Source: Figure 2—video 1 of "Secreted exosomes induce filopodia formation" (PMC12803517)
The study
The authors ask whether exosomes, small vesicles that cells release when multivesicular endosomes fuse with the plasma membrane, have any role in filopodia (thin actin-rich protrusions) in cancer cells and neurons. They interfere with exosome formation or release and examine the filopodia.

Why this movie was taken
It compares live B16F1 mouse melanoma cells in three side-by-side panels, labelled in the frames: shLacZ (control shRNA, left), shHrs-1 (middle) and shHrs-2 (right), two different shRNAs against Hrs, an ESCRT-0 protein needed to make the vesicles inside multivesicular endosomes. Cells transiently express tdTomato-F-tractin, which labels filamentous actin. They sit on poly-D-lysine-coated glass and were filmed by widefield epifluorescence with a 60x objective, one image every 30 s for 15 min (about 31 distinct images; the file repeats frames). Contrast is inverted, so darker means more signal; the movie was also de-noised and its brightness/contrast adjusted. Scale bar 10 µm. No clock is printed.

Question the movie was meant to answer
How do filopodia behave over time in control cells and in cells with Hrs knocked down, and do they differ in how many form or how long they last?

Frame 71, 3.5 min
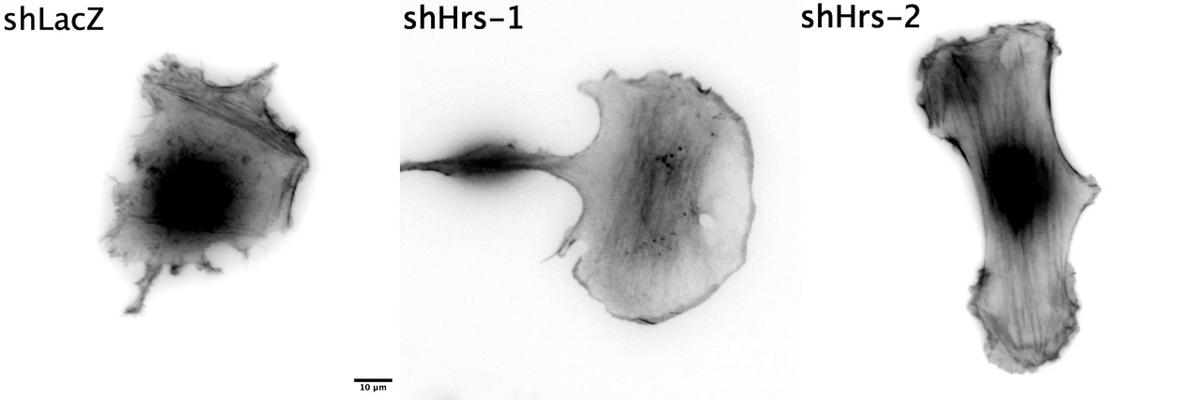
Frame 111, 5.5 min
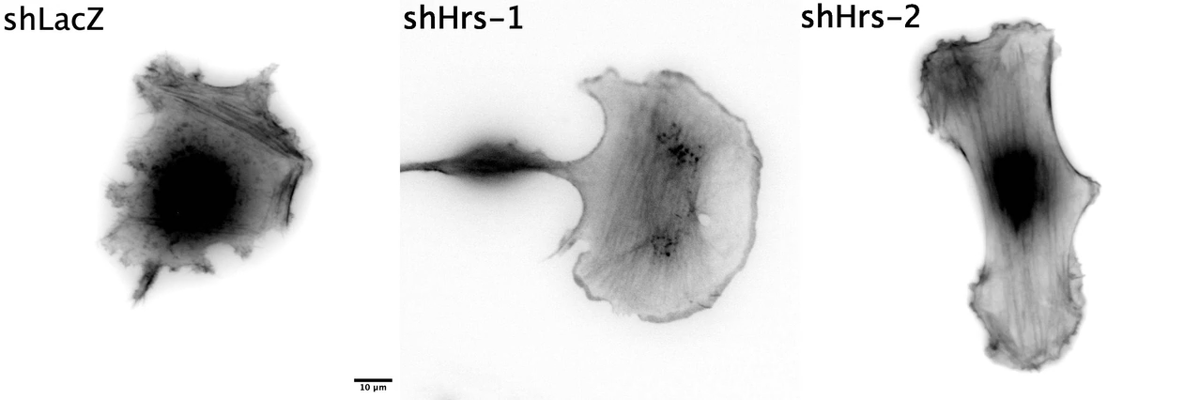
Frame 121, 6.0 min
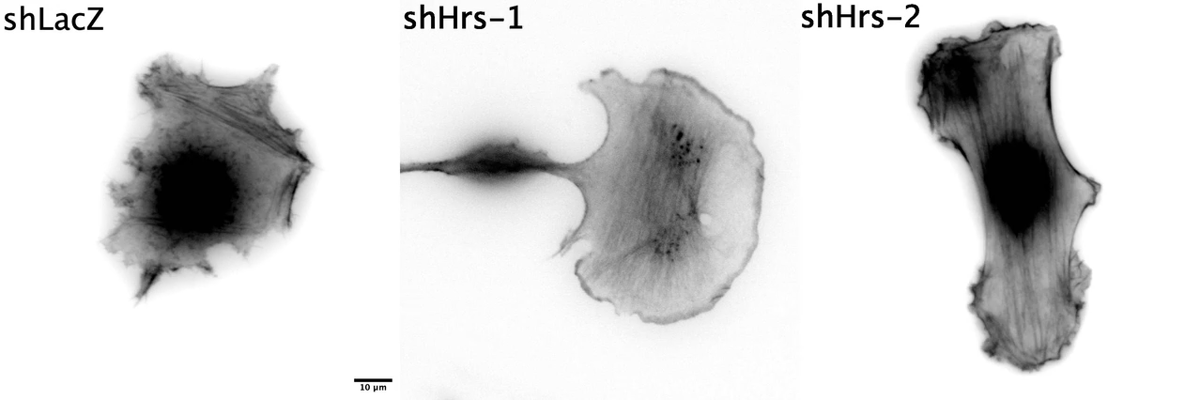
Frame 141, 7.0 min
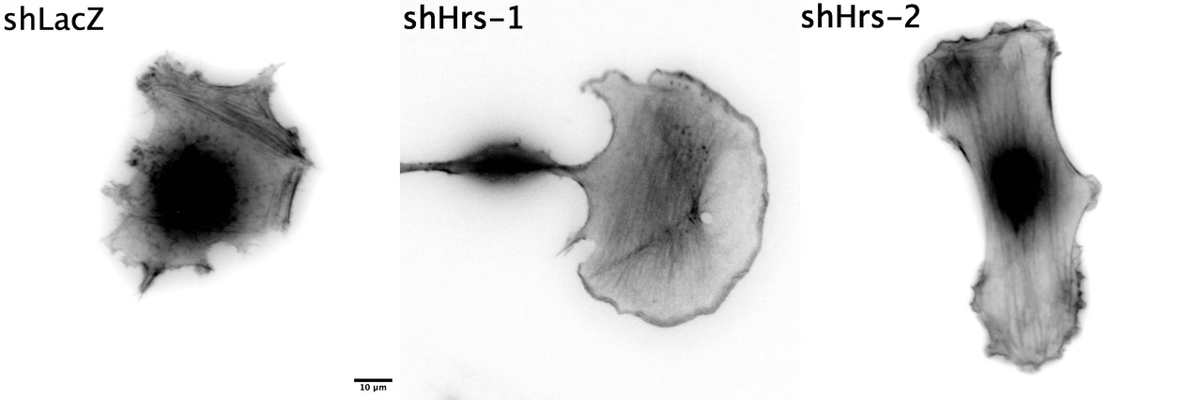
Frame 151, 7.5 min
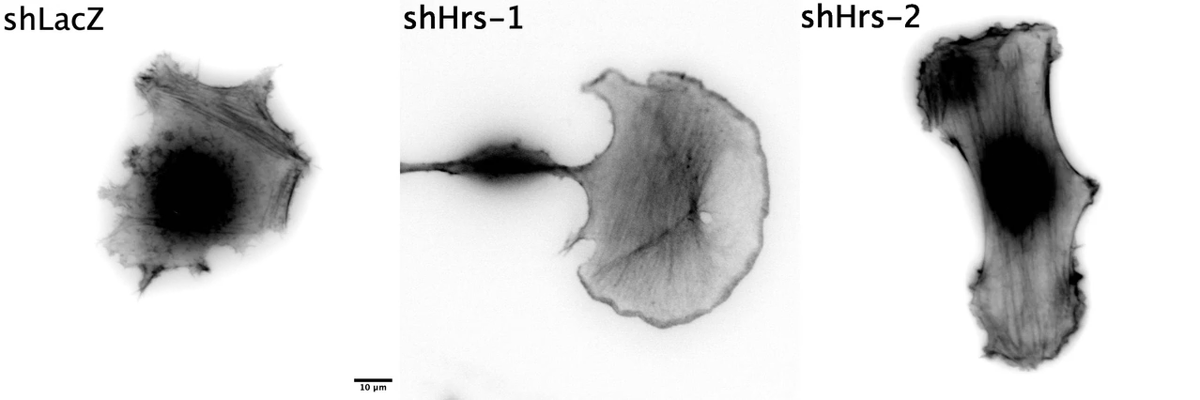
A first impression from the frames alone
Actin puncta map out a curve that is then occupied by a contractile-looking actin arc. Seen: two separate puncta groups fill in, and by about 5 min a chain of puncta links them past the clear spot. The lower group briefly looks ring-like around 5.5-6 min. By about 7 min most lower puncta are gone, and fibres run along nearly the same curve, thickening to 8.5 min and beyond. Established: podosome-type cores can form clusters and rosettes, are linked by actomyosin cables, and can be replaced by bundles when contractility rises. Inference: the puncta may seed or be consumed by the arc, a local switch from core-type to contractile actin. The alternative is that puncta and arc independently mark the same lamella boundary. An effect of Hrs loss on endosomal actin (actin-coated endosomes) is also possible but untested.

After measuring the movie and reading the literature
Actin dots and a later actin cable
In one melanoma cell out of six viewed, a short-lived group of actin dots overlaps for about two minutes with a growing actin cable beside it, but the movie does not show whether the dots become the cable or whether both simply form in the same zone of the cell.

In 1 of 6 B16F1 cells viewed, small actin dots gather in the inner lamella and an actin bundle strengthens in much the same region. What links them cannot be tested here: only actin was labelled, images are 30 s apart and there is one event.

The dots and the fibre are real. Lower-dot contrast leaves baseline at 2.5 min, peaks at 4-5 and falls by 6.5, and dots persist between images beyond a shifted control. Normalised fibre height rises from 4.5 to 10 min by about fivefold in the middle, threefold near the spot and twofold in the outer part.

The first reader's sequence needs correcting. The fibre does not take over an empty track at 7 min. It is visible from about 4 min, reaching from the trailing edge into the inner side of the lower cluster, although its measured onset is only modestly above other ridges and could be 3-4 min. Dots and fibre overlap for about two minutes.

Position gives a mixed answer. At 4-4.5 min lower dots lie 1.3 µm from the later arc, nearer than moved copies of the cluster (p about 0.01). By 6 min the median is 3.2 µm and no better than chance (p = 0.19), the mean offset being 2.5 µm to the front. At 5.5 min the result depends on which arc is used, and the four dots left at 7 min lie back on the line. The border of the dense inner zone, drawn before the cluster existed, lies 1.4-1.9 µm from the dots and 1.3-1.9 µm from the arc. That supports two structures sharing an older zone. It is not decisive: one threshold, no matched null, a weaker match than the arc's relative to general pixels at 4.5 and 5 min, and the border later leaves the middle arc by 4 µm.

I favour the shared zone at about 45%, seeding at 27% and suppression of dots by the cable at 18%. 'Contractile' and 'podosome-type' are inferences.

An endosomal effect of Hrs loss is unlikely but untested: Hrs depletion is reported to lower endosomal actin, the one shHrs-2 cell lacks such a cluster, and one endoglin-knockdown cell has dots. With one cell per panel no Hrs effect can be claimed.

The event was absent from sampled images of the five other cells, though the saturated shLacZ body could hide dots. In the passages and figures opened, the source scores filopodia only. The nearest opened result is myosin-IIA-dependent fusion of dot podosomes into lines in megakaryocytes; stress fibres from cortical actomyosin foci are also known. What remains is one unexplained co-occurrence, so interest is low.

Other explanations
1. Dots seed or feed the cable (about 27%). For: early proximity (p about 0.01 at 4-4.5 min), dots precede the fibre by perhaps 0.5-1.5 min, their fall precedes its steep rise, few dots at 7.0 min lie on the line (n=4). Against: outer fibre forms where dots are scarce; lower dots average 2.5 µm off the line at 6 min; no dot seen merging at 30-s sampling. Missing: fast imaging, myosin and core markers.

2. The tensing cable suppresses or disperses dots (about 18%). For: the fibre is present before the dots fade and strengthens as they fade. Against: timing only. Missing: myosin inhibition.

3. Endosomal actin altered by Hrs loss (about 5%). Against: Hrs depletion lowers endosomal WASH, Arp2/3 and F-actin in HeLa and MDA-MB-231; no comparable cluster in the one shHrs-2 cell; dots in one non-Hrs cell. Missing: endosome marker; not excluded.

4. Contrast, focus or denoising artefact (about 5%). Brightness jumps and denoising are real, but ridge height was normalised and dots persist beyond the shifted control. Focus was not measured.

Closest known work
Nearest opened: PMC9012751. In megakaryocytes on collagen, dot podosomes fuse into linear ones in 10-15 min, needing myosin IIA. Same: dots and a line over minutes. Different: fusion is seen and lines follow collagen; here PDL-coated glass, line beside the dots, no fusion seen. What is left as new is one unexplained co-occurrence in a B16F1 cell.

PMC7877910 (opened): stress fibres from cortical myosin II/actin foci without earlier bundles, U2OS. Different: myosin imaged.

PMC5708734 (opened): Arp2/3-dependent actin clusters recruiting Tks4/5, cortactin and N-WASP, NRK cells. A possible ordinary identity for the dots; no arc.

PMC3396643 (opened): myosin puncta in lamellae and concave arcs become lines after blebbistatin washout.

PMC6028553 (opened): Hrs depletion lowers endosomal F-actin and gelatin degradation.

Abstracts only: PMC5765046 (rosette fission), PMC6858452 (myosin IIA between podosomes), PMC12691643 (podosome loss with stress fibres), PMC4714978 (arcs fuse into ventral stress fibres).

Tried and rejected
- Loose peak detector counted striations (69-135 peaks); replaced.
- Threshold centroid of the spot and body phase correlation were unreliable or followed the cell body; replaced by a Laplacian tracker.
- Lower-cluster contrast in a check returned nan; redone in a check.
- Cross-panel dot counts (shLacZ 11-19, shHrs-1 42-55, shHrs-2 3-11 at sampled times) are flat in time, not area-normalised and include texture, and did not pick out the event seen by eye; not used.
- Late lower-cluster 'contrast' (0.13-0.16 after 7.5 min) does not fall further because fibres are picked up.
- The border test's 'all dots' set includes about 3 spurious points at the concave edge (a check picture); only the lower set is used.
- Not run: matched-shape null and threshold sweep for the border, focus measurement, dot-to-fibre mass balance (display-adjusted denoised 8-bit video).
- An earlier draft called the border comparison decisive at 60%; its weakness relative to chance made me lower it to 45%.

